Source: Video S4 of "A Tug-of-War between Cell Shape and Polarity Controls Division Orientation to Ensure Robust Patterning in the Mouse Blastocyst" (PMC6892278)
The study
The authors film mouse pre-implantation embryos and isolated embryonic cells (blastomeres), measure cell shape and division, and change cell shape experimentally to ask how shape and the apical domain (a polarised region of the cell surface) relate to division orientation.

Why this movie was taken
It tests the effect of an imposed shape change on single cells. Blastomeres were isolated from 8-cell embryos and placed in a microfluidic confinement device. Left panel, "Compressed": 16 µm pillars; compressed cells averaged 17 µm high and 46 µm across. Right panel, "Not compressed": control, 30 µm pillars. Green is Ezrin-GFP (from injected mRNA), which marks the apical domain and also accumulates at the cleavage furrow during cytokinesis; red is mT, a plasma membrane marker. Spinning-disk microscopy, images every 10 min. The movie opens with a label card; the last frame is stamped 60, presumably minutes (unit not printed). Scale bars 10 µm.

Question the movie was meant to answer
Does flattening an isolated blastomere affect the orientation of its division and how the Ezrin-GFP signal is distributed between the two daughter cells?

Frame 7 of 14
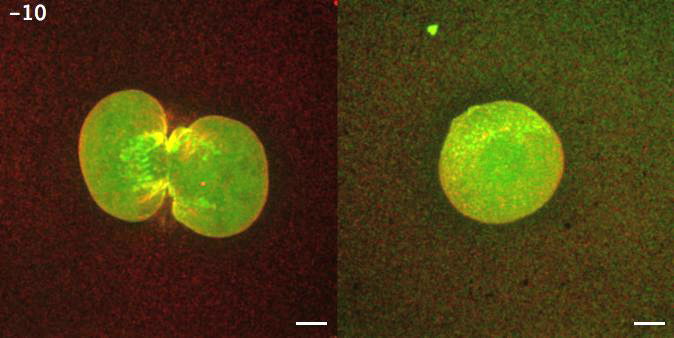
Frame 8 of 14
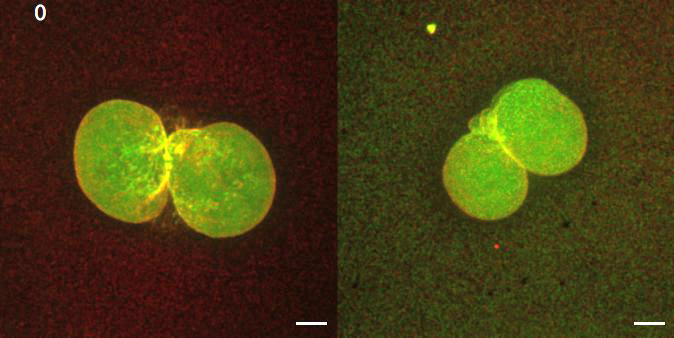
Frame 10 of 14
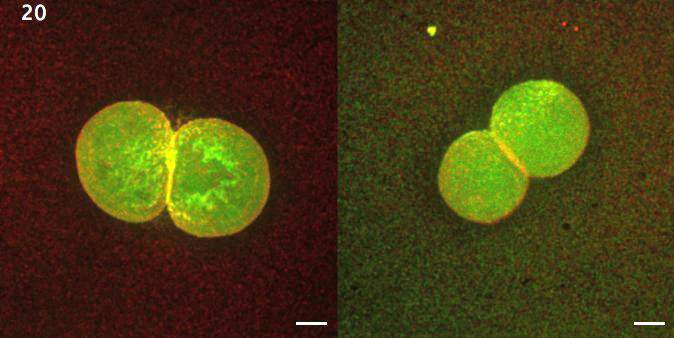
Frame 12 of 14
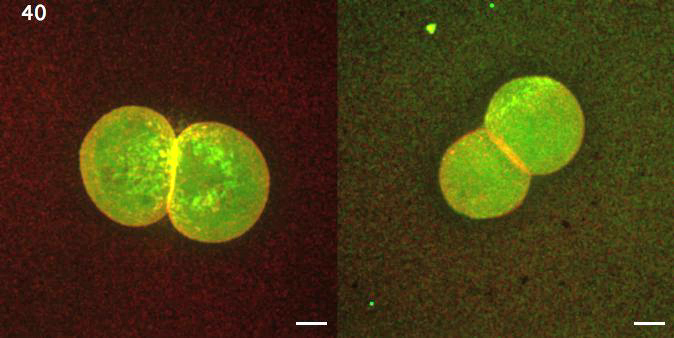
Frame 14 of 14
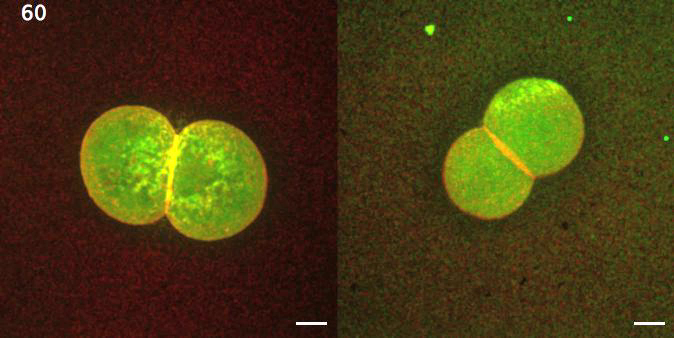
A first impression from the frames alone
The compressed sister boundary keeps Ezrin for at least 60 min, while the control contact becomes Ezrin-poor. Seen: from furrowing onward the compressed boundary stays bright for both Ezrin-GFP and mT, through to 60. The control boundary changes from Ezrin-rich at 0 to mT-dominated by about 20 to 30 and stays so. Established: cell contacts normally exclude apical Ezrin, and furrow Ezrin should disperse after cytokinesis. Inference: a furrow that cuts through an apical domain may trap apical membrane at the nascent contact, or confinement may slow contact maturation or abscission. Folded apical cortex lying above the boundary is an alternative.

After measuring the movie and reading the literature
One flattened cell's daughters keep boundary Ezrin
In the one flattened mouse embryo cell filmed, the boundary between its two daughters kept its Ezrin signal for at least an hour after division, whereas in the one round cell filmed beside it the boundary lost most of that signal within about 30 minutes; why they differ is untested.

Limits first: this is one flattened cell and one round cell, and the experiments that would give the cause (an uncompressed symmetric division, a compressed asymmetric one, unprojected sections, junction and midbody markers) are not in the files.

An isolated mouse blastomere marks its apical side with Ezrin, and Ezrin also gathers at the cleavage furrow. The authors say so and waited an hour after cytokinesis before comparing daughters. Does the furrow signal go away?

In the round cell it mostly does. The boundary's Ezrin step above its flanks falls from 38.9±5.7 at 0 to 8.6±2.0 at 30 and 5.4±2.7 at 60, while the membrane marker rises from 69 to 115. In the flattened cell it does not fall measurably: 46.1±8.4, 51.3±5.3, 50.2±3.5, with signal in every quarter of the boundary. The Ezrin/membrane ratio goes from 0.56 to 0.05 in the control and 0.69 to 0.52 in the compressed pair. A cruder automatic measure agrees in direction but shows a smaller contrast and a lower starting level in the control. Much of the compressed boundary is clipped by the display, so presence is secure but constancy is not.

The first reader asked for optical sections, and Figure 4B supplies a side view. At 60 the boundary carries a yellow wedge joined to the apical layer on the lower face and reaching through most of the height. It is therefore not only a fold above or below. But if these are projections, an Ezrin-rich perimeter would look the same. Video S5, one division in a compressed embryo, has a bristly Ezrin-rich blob lasting at one end of the contact, with a weaker line elsewhere. That favours the perimeter, though the line is not Ezrin-free and the clipped area shrinks with time. I favour cortex held at the contact edge, at about even odds; Ezrin across the contact face remains possible.

Compression is not shown to be the cause. The flattened cell split its apical domain; the control gave it to one daughter. Domain splitting, confinement and individuality are confounded, and delayed abscission is untested.

The retention is visible in the printed figure but not discussed in the passages read. The nearest earlier study that I opened, PMC5300053, measured Ezrin an hour after division while excluding the cell-cell interface; the present Methods passage does not mention exclusion. Whether the interface was included, and whether it mattered, is unknown. What is new is a small time course in one pair of cells, a useful caution more than a discovery.

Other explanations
1. Ezrin genuinely across the contact face (trapped apical membrane, or exclusion failing or delayed): about 27%. For: nearly full-height XZ stripe; signal along the whole XY boundary; both channels about twice the free rim at 60 (Ezrin 2.25, mT 2.13; control 1.50 and 2.47), as two apposed unsorted membranes would give. Against: clipping, possible projection, and the weaker remainder of the contact in Video S5.
2. Confinement itself slows furrow-Ezrin dispersal or abscission wherever the apical domain lies: about 13%. Untested: no midbody marker. mT builds to a similarly strong boundary in both cells, which does not report abscission.
3. Mostly viewing geometry or ordinary cell-to-cell variation: about 8%. For: 1 cell per condition; the compressed boundary lies beside apical patches. Against: flank-subtracted signal; the control contact seen obliquely in XZ is orange at 60.
4. Display clipping or bleed-through alone: about 2%.
Compression and splitting of the apical domain are confounded: the control gave its domain to one daughter.

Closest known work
Nearest opened: PMC5300053 (passages). Same: isolated 8-cell blastomeres with an Ezrin reporter, ratio measured 1 h after cytokinesis 'excluding cell-cell interface'. Differs: no compression, and no interface time course in the passages read.
PMC6892278 (source, opened in passages and Figure 4): furrow accumulation and the 1 h wait stated; retention visible in Figure 4B, not remarked.
Left as new: only the time course showing that the furrow signal outlasts 60 min in one compressed, domain-splitting division and not in one uncompressed division.
Not opened, search extract only: PMC5376319 (polar domain segregation in isolated blastomeres); PMC4822036 and PMC4976216 (apical determinants brought to the cleavage site or midbody in epithelial cells, a related idea through vesicles). Title/abstract searches returned no paper on Ezrin retention at a compressed sister contact; that is not proof of absence.

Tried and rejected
The automatic contact measure blended neighbouring apical patches and overran the contact ends; replaced by hand-placed ends and flank-subtracted steps. Same direction, but the contrast is larger in the second, so its size depends on the method. Video S5 values use projected, partly clipped signal and hand-placed ends: only rough end-to-end differences are used. mmc2, a symmetric uncompressed division, shows furrow Pard6b fading over about 20 min by eye, but marker and stage differ, so it is not a control. mmc4 ends at 0; mmc8 has no Ezrin.

